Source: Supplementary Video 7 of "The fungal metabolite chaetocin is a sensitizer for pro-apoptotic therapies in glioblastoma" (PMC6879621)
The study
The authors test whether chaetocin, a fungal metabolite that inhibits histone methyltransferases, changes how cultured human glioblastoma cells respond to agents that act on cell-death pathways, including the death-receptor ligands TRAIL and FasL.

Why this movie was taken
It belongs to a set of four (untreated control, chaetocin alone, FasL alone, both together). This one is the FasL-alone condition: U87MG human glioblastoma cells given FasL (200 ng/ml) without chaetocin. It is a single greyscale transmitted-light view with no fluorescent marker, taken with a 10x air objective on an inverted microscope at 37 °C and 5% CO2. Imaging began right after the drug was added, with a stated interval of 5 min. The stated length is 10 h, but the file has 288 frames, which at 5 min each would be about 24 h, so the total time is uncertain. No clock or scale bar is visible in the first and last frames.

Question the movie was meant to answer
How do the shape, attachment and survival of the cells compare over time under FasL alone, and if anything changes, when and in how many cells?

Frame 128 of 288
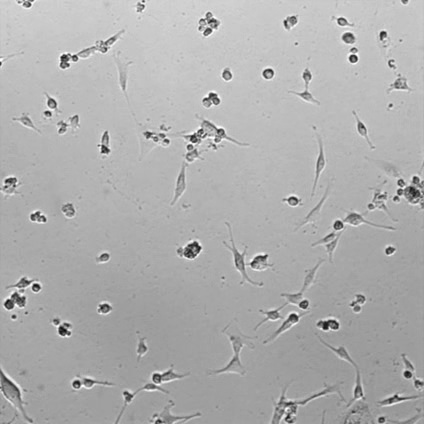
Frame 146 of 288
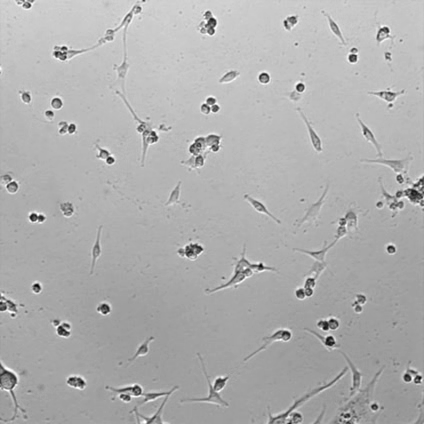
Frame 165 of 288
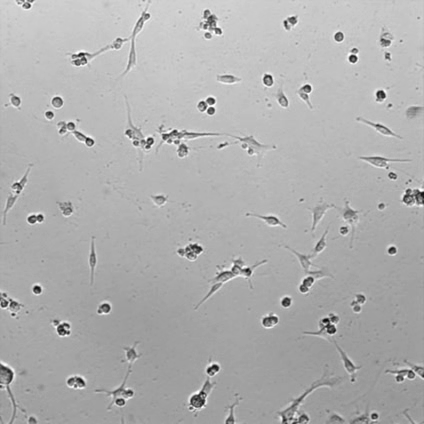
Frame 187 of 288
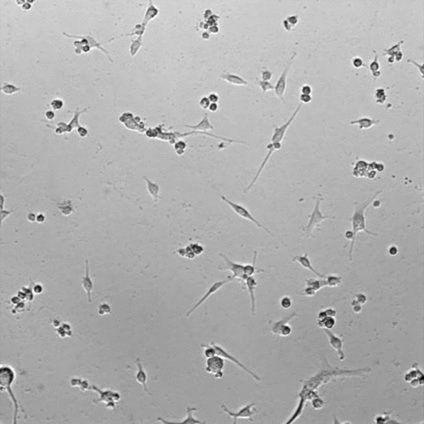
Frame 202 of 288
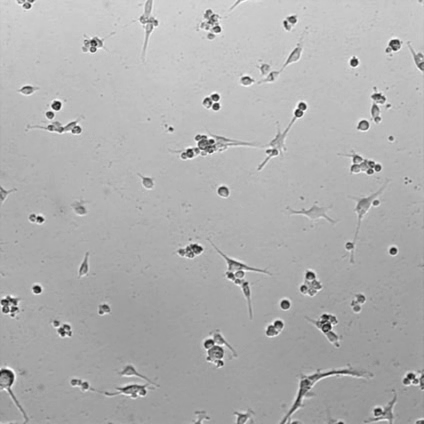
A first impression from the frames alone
A cell round for about 40 frames appears to become two spreading cells rather than die. The frames show an oval cell become a smooth sphere by about 123 to 128 and hold that form through 156. It is irregular at 165, two stacked bodies at 173, and two bodies that spread at 187 to 205. At 5 min per frame the rounding lasts about 3 h, against 6 to 10 frames for most divisions read in this film. The notes left this cell's fate open. If one sphere gave both cells, this is a delayed mitosis, or a long non-mitotic rounding followed by division, with surviving daughters. Inference: sublethal Fas signalling or a prolonged mitotic checkpoint could delay but not kill. A spindle passing close by at 165 to 181 could have supplied one of the bodies.

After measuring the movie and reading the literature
A slow-dividing cell's two daughters soon appear dead
One brain-tumour cell given the death signal FasL stayed round for about three hours and split into two cells that spread briefly, but both then rounded up, darkened and stopped moving within six hours as dying cells do; untreated cells sometimes divide just as slowly.

What is untested comes first: no DNA or caspase marker exists, so mitosis and death are read from shape, and the causes of the delay and of the deaths were not tested.

The first reader suspected that a cell which stayed round for unusually long under FasL had divided late and left two live daughters. The division holds up; the survival does not.

Full-rate frames show one tailed cell retracting at about frame 123 and staying a smooth sphere to 165, about 42 frames or 3.5 h at the stated interval. A bar like a metaphase plate crosses it from about 143 to 160. At 166 it breaks into two blebbing halves, which calm by 173-177 and extend processes from 187. The spindle suspected of supplying one body is a separate third cell, so one sphere gave both.

The window closed too early. Both daughters (2 of 2) became small dark spheres, at 218 and 234, 52 and 68 frames after the split. Neither respread, and each moved by about 1 px over some 25 frames. That is how dead cells look here, although one changes shape slightly at 285-287.

Is the delay an effect of FasL? The control does not suggest so. Thirteen untreated divisions had a median of 18 frames, five lasting at least 26; eight under FasL had a median of 13, one or two that long depending on how one cell is timed (p=0.23). Two tracks of about 80 frames ending in blebbing appear in a second untreated control. Slow mitosis is thus present in 2 of 2 controls. Against this reading, our cell is slower than 12 of the 13 control divisions scored in Video 5 and the slowest of eight under FasL. With one field each and onsets read by eye, a small FasL effect cannot be excluded. Light stress, known to lengthen mitosis, and abnormal chromosome number are untested candidates.

Did the slow mitosis doom the daughters? One other slow FasL division left daughters that had not respread by frame 200, and two quick ones left daughters that spread. But of two 16-frame divisions one gave bodies that spread and the other seems to end in a clump of round cells, and blebbing also occurs in quick divisions. The paper's own counts show FasL alone cutting cells to about 40%, so double death needs no special cause.

The nearest opened paper describes siblings dying shortly after mitosis under TRAIL; long arrest is known to lower the caspase threshold. What is left is one FasL lineage in glioblastoma cells. The source passages read give no division times or daughter fates.

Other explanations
1. A second cell supplied one body: excluded by full-rate frames, three bodies present after 166. 0.02. 
2. FasL prolonged this mitosis: not needed, since slow divisions occur without it, but not excluded for a single cell slower than 12 of 13 scored controls. 0.2. 
3. Interphase rounding, then a normal short mitosis: no clear bar before about 143, so part of the 42 frames may be pre-metaphase or non-mitotic; a bar for about 17 frames still suggests slow metaphase. 0.15. 
4. The long mitosis primed the daughters to die: for it, slow cell (37,221) gave daughters that had not respread by 200, the last frame viewed, and two quick clean divisions gave daughters that spread. Against it, a 16-frame division (363,125) gave bodies that spread, another 16-frame one (53,339) seems to end in a clump of dark round cells, and the deaths came hours later in a field with heavy killing. 0.2; a lineage set is needed. 
5. Light stress or abnormal chromosome number causes slow mitoses in all conditions: fits the controls; neither was measured. About 0.5 for the cause of the delay. 
6. Daughters round but alive: shape change in one at 285-287. 0.1.

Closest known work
Nearest: PMC7271993 (passages opened): NCI-H460 cells given TRAIL; some delay death past mitosis and die in the next generation, and it states that siblings dying after mitosis commit synchronous apoptosis shortly after. Same: death-receptor ligand, division under treatment, both sisters lost within hours. Left as different here: FasL, glioblastoma, one slow mitosis; only one lineage. 
PMC4389791 (passages opened): prolonged mitotic arrest lowers the caspase threshold and affects fate after exit; microtubule poisons, no death ligand. 
PMC10620154 (passages opened): strong blue light prolongs mitosis. 
PMC8306299 (passages opened): U87/U251 time-lapse with abnormal mitoses under a muscarinic agonist. 
PMC6246935 (passages opened): mitotic duration in A172 under an Aurora inhibitor. 
PMC2946429 (not available): its title, seen in the PMC4389791 reference list, says prolonged prometaphase blocks daughter proliferation. 
PMC2151300 (opening only, not opened): taxol augments CD95L killing of glioma cells.

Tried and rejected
Second cell supplying one body: rejected. Surviving daughters: rejected by following them to the end. FasL-specific delay: not supported, not excluded. 'Slow divisions bleb, quick ones are clean': rejected as a rule, since FasL divisions of about 8 and 10 frames (112,23; 226,193) also bleb. Box frame-difference motility: dropped, because passing neighbours contaminated it (blank box rose to 7.1); centroid tracking used instead. The round-cell finder recovers the target at 124-165 but misses clustered cells and fragments tracks, so the counts are not a census.

